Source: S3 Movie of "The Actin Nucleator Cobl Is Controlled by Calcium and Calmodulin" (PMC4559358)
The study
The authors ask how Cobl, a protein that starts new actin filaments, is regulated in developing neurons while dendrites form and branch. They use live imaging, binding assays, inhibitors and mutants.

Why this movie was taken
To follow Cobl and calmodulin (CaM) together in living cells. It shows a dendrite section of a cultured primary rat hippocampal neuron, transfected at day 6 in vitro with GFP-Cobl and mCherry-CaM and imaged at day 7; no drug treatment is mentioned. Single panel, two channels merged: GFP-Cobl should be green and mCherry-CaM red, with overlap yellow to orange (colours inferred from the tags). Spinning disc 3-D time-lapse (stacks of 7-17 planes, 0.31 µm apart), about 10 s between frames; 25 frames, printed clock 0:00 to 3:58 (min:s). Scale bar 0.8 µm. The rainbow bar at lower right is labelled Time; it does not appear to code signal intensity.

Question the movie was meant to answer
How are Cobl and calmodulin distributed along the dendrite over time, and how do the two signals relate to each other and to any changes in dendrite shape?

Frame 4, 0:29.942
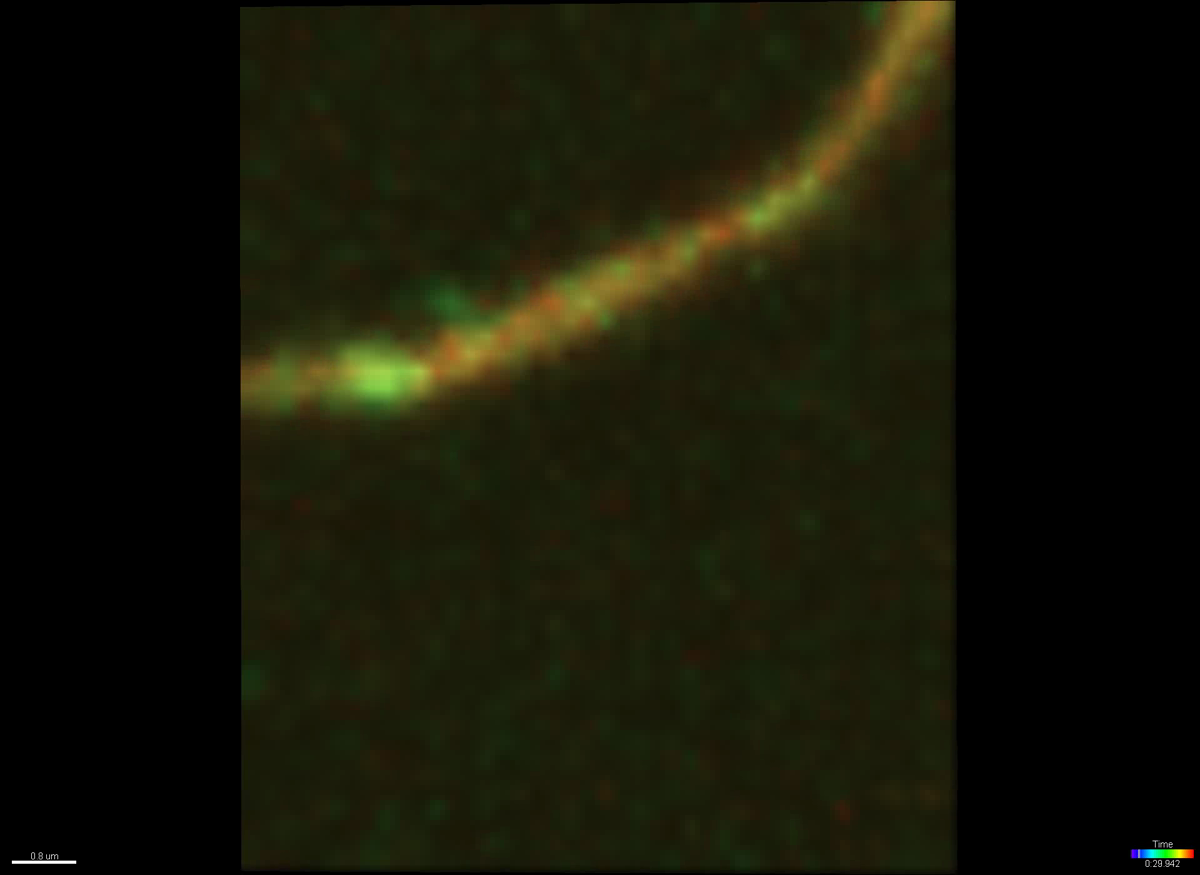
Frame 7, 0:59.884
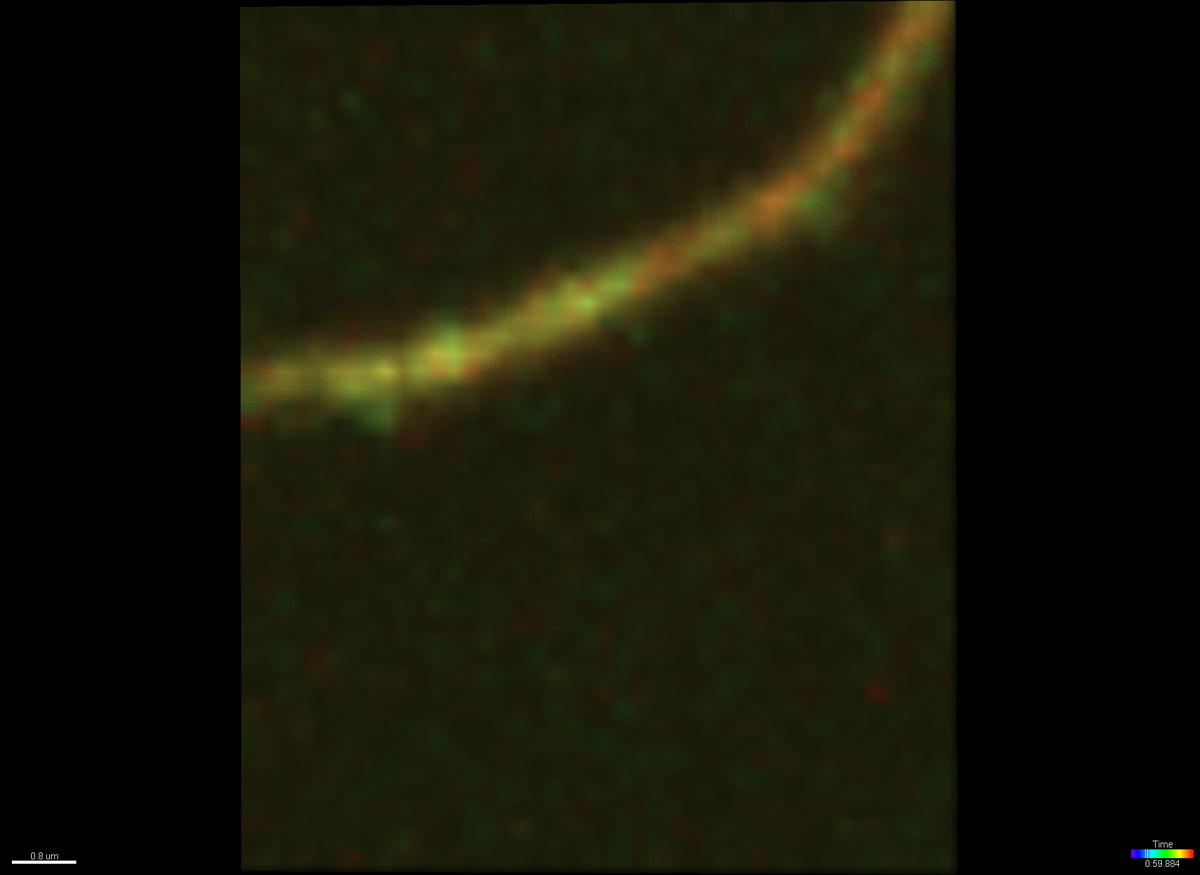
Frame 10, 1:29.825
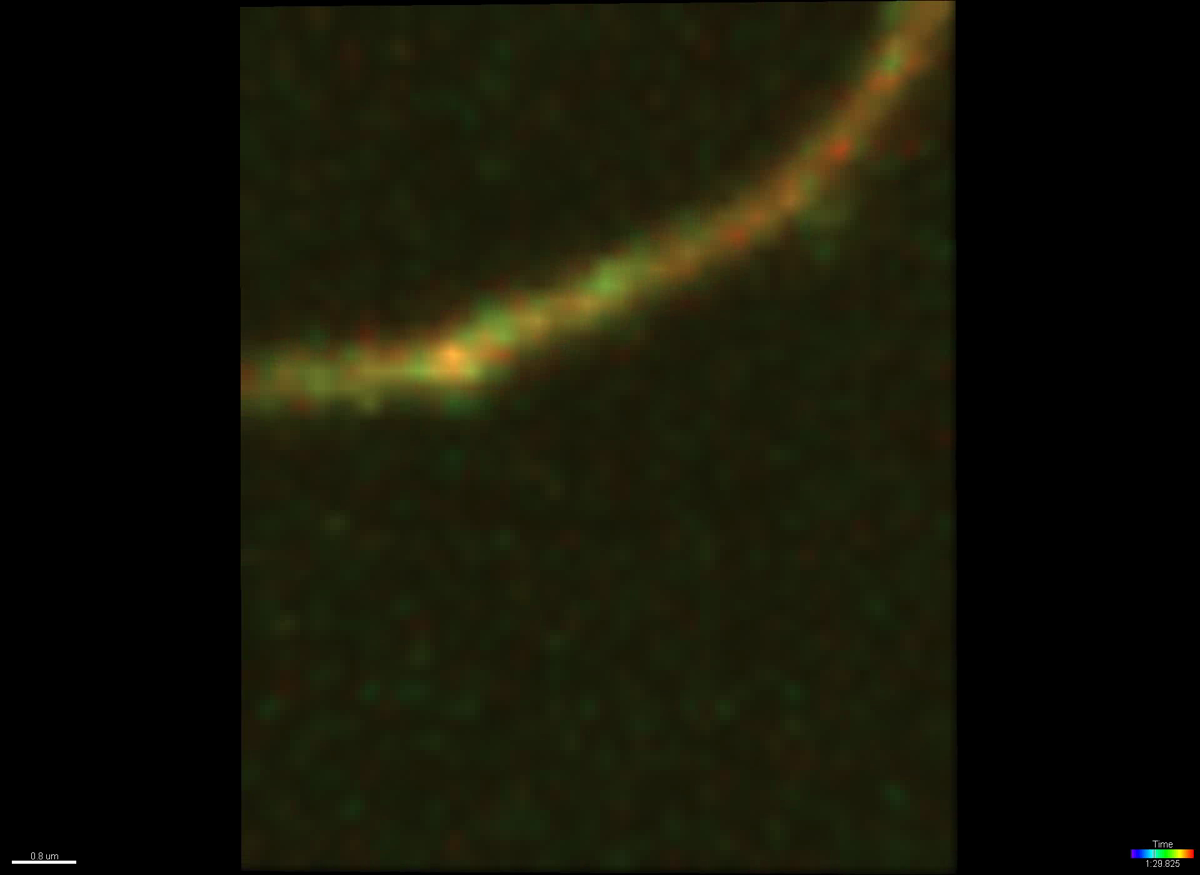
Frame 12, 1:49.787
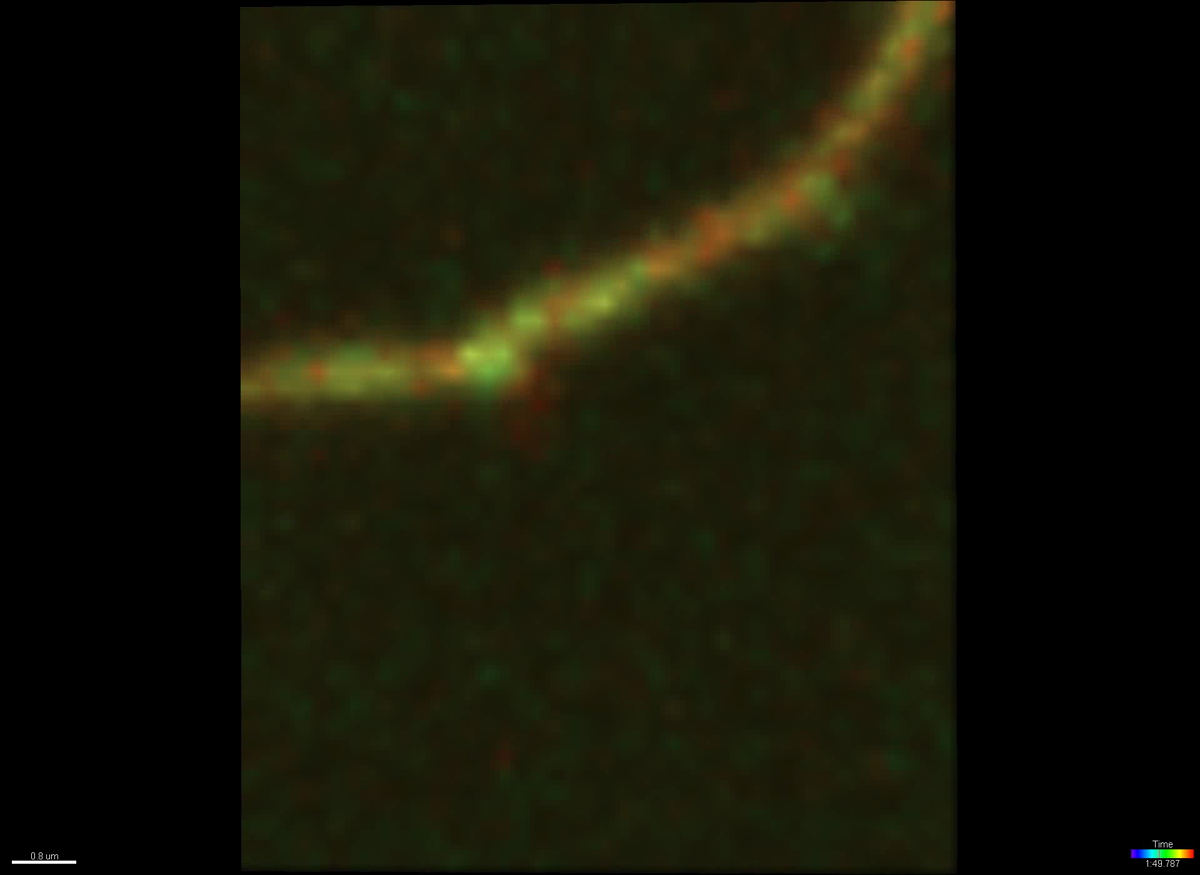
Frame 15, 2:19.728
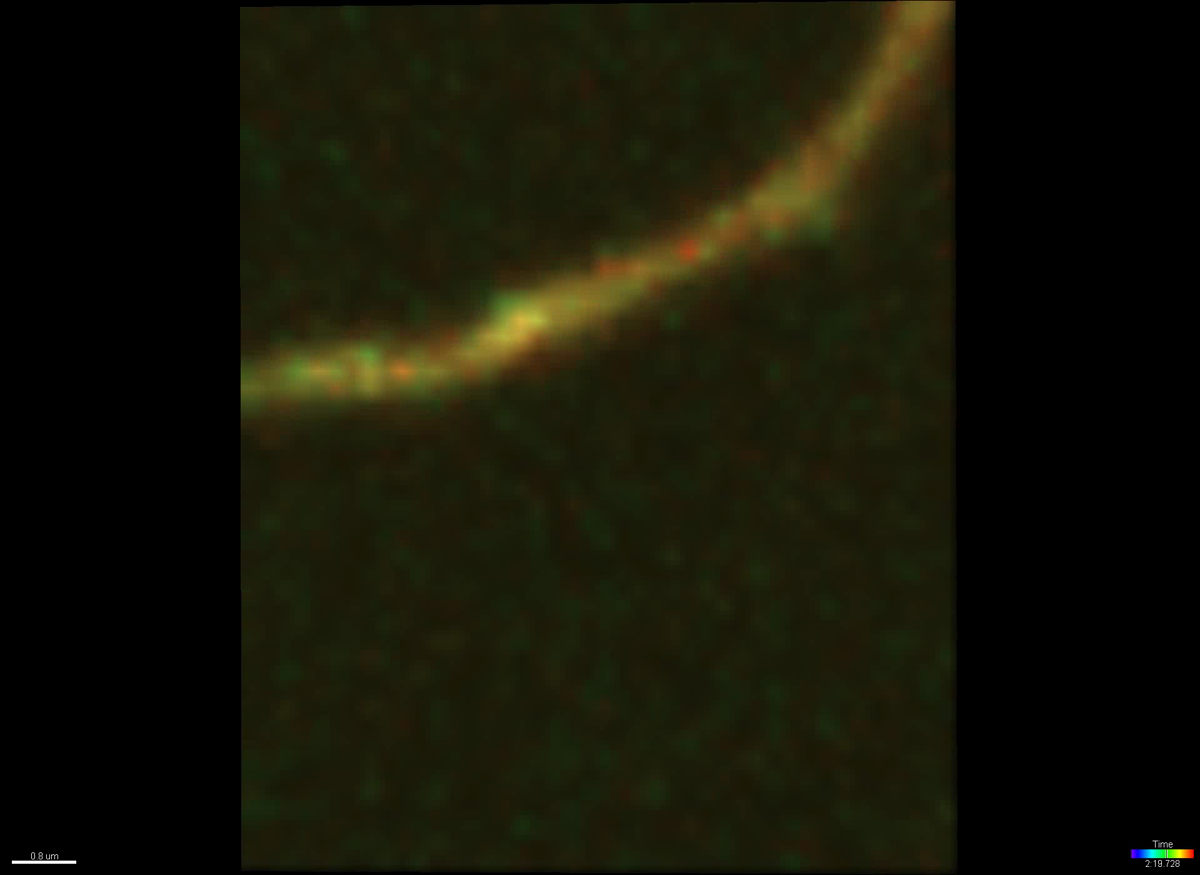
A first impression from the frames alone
The Cobl foci may be one zone creeping along the dendrite in one direction until a process erupts. Seen: the strongest Cobl patch moves mostly one way. It lies beside the bend (frames 4-6), at the bend (7-10), just past it (11-14), farther along (15-16), and the lasting process emerges just ahead of it at frame 17. By eye this is about 2-2.5 µm in a little over 2 min, roughly 0.02 µm/s, with few backward steps. The notes treat these as three separate sites. Known: slow travelling actin waves that emit protrusions occur in neurites of cultured hippocampal neurons. Inference: a propagating excitable Cobl/actin zone could be scanning the shaft and sending out short-lived protrusions. After the eruption the order breaks: the frame 19-20 focus sits behind the base, as if the zone had reset. Chance ordering of independent foci remains possible.

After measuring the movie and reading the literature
Bright Cobl patch steps along dendrite before branching
In one movie, the brightest patch of the actin-building protein Cobl shifted about 2 µm along a nerve-cell branch in about two minutes, mostly by lighting up successive spots, and a lasting sprout then grew beside the last one, but this single ordered run cannot be told from chance.

What could not be settled comes first. Whether these Cobl patches are one moving zone needs many dendrites, an actin marker and a volume marker. None is available here, and the test I could run, counting ordered runs in the other movies, gave 2 events against 0.77 expected by block shuffling (p = 0.17). The wave idea therefore remains unproven.

Cobl starts actin filaments and gathers in the dendrite shaft before a sprout emerges. The source paper treats the gatherings as distinct sites. The first reader proposed a single zone creeping along the shaft.

The sequence itself is real, in 1 of 1 run. The brightest patch sits near 1.85 µm (frames 3-6), 2.5 µm (7-11), then 3.2 to 3.85 µm (12-16), overall 0.93 µm/min. Calmodulin follows the same course, and the neighbouring stretch shows no coherent shift. Stage drift is negligible and the bend does not travel. The lasting process appears at frame 17 beside the last patch.

The movement is stepped. At the first two stops the patch stays still, and in frame 5 a weaker peak already stands at the second site while the first is brightest. Only frames 14-16 look like sliding, and there green/red is about 1, so extra thickness could contribute. A focus in frames 19-20 lies behind the new process. An early side signal near 3.3 µm in frames 1-3 also breaks a tidy order of protrusions. Counting episodes, one-sided p is 0.083.

Elsewhere the picture is mixed. In S1 and S4 most foci stay in place. S4 has one run in which neighbouring positions brighten in sequence over about 1.7 µm, beside side protrusions. S1 dendrite B has a faint, diffuse drift without a visible protrusion. S2 could not be tested. These show that shifting Cobl foci are not unique to this movie, but not that they are waves.

Fig 3A and S4 Fig show the frames with arrows at shifting places, without measuring movement; the passages read do not describe it. The nearest known result is fly actin blobs, which travel at about 1.4 µm/min and stall where branches form. Hippocampal actin waves are faster and widen the neurite. What is left as new is a possible Cobl/calmodulin version in one rat dendrite.

My reading: discrete foci, by chance order or local coupling, about 57%; a stop-and-go travelling zone about 33%; thickness or end-on protrusion about 10%. The observation stands; cause and mechanism are untested.

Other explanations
1. Chance order of independent sites (about 37%, part of the 57%). For: three dwell blocks fall in this order 1 time in 6; with f19-20 included, one-sided p 0.083, two-sided 0.125; ordered runs in other movies not above block-shuffle chance (2 seen, 0.77 expected, p 0.17). Against: the 4 sites of the S4 run brighten in turn, which looks organised.

2. Relay between coupled neighbours (about 20%). For: overlap of sites 1 and 2 at f5; S4 neighbours brighten in sequence. Against: no coupling measured.

3. One travelling zone (about 33%). For: direction, final shift, about 1 µm/min, S4 and S1 B. Against: dwells, backward f19-20 focus, early side signal at 3.3 µm, weak count.

4. Stage drift or moving bend (below 2%). Drift at most 0.3 px; red-channel bend unrelated to focus (Spearman -0.02). The shaft does move sideways locally by about 0.1 µm.

5. Thickness or end-on protrusion (about 10%). For: CaM brightens too, and green/red is about 1 at f7, f10-11 and f15-16, so those positions, including the last shift, could be local volume. Against: green/red 1.68 at f4 and 1.48 at f9; relative width changes little. No inert volume marker here.

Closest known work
Nearest, PMC6168249 (opened): fly dendrite F-actin blobs travel both ways at 1.4 ± 0.6 µm/min, stall, and 83% of new branches had a blob there first; it cites this Cobl paper for local nucleation before branching. Same: about 1 µm/min, ends where a branch emerges. Different: F-actin, fly in vivo, blobs about 3 µm, 404 tracked. Left as new: only the possible Cobl/CaM version in a rat dendrite, from one run.

PMC4805541 (opened): hippocampal actin waves, 2-3 µm/min, 1-2 per hour, nearly always anterograde, widening the shaft; here slower, smaller, no clear widening.

PMC8282341 (opened): Cobl-like and syndapin I gather in 0.25-1.2 µm spots before branching, with repeated attempts; 'highly mobile subpool' is inferred from fading; no propagation in the passages read.

PMC4559444 (opened): Primer on this paper, local patches.

PMC4381785, PMC6669925 (not opened; abstracts): actin patches that seed filopodia; shaft actin patches.

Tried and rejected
My first draft said no other movie repeated the run; a systematic scan, calibrated on this run, found candidates in S1 B and S4, so that was withdrawn. The candidates are themselves weak: S1 B has peaks 1.2-1.46 times baseline and slope 1.2 ± 0.5 µm/min over f38-53; a lower threshold added an S1 A window; visually it is only a diffuse brightening. S4 has the sequence 22.4, 21.9, 21.3, 20.7 µm over about f3-21, slope -0.54 ± 0.15 µm/min assuming 6 s per frame, with jumps back to 22 µm at f9-10, f24 and f27, beside growing side protrusions.

Frame-shuffle p 0.0018 rejected because dwell makes frames dependent. S1 A creep depends on method: -0.21 or -0.12 µm/min, junction -0.05; windowed lag -0.47 µm in 10 frames. Three S4 bright spots tracked over 110 frames: net shift 0.1-0.2 µm, SD 0.11-0.33, one with slope -0.0037 µm/frame; late S4 band near f113 is a gap. Moving bend rejected. One script failed and was rerun.

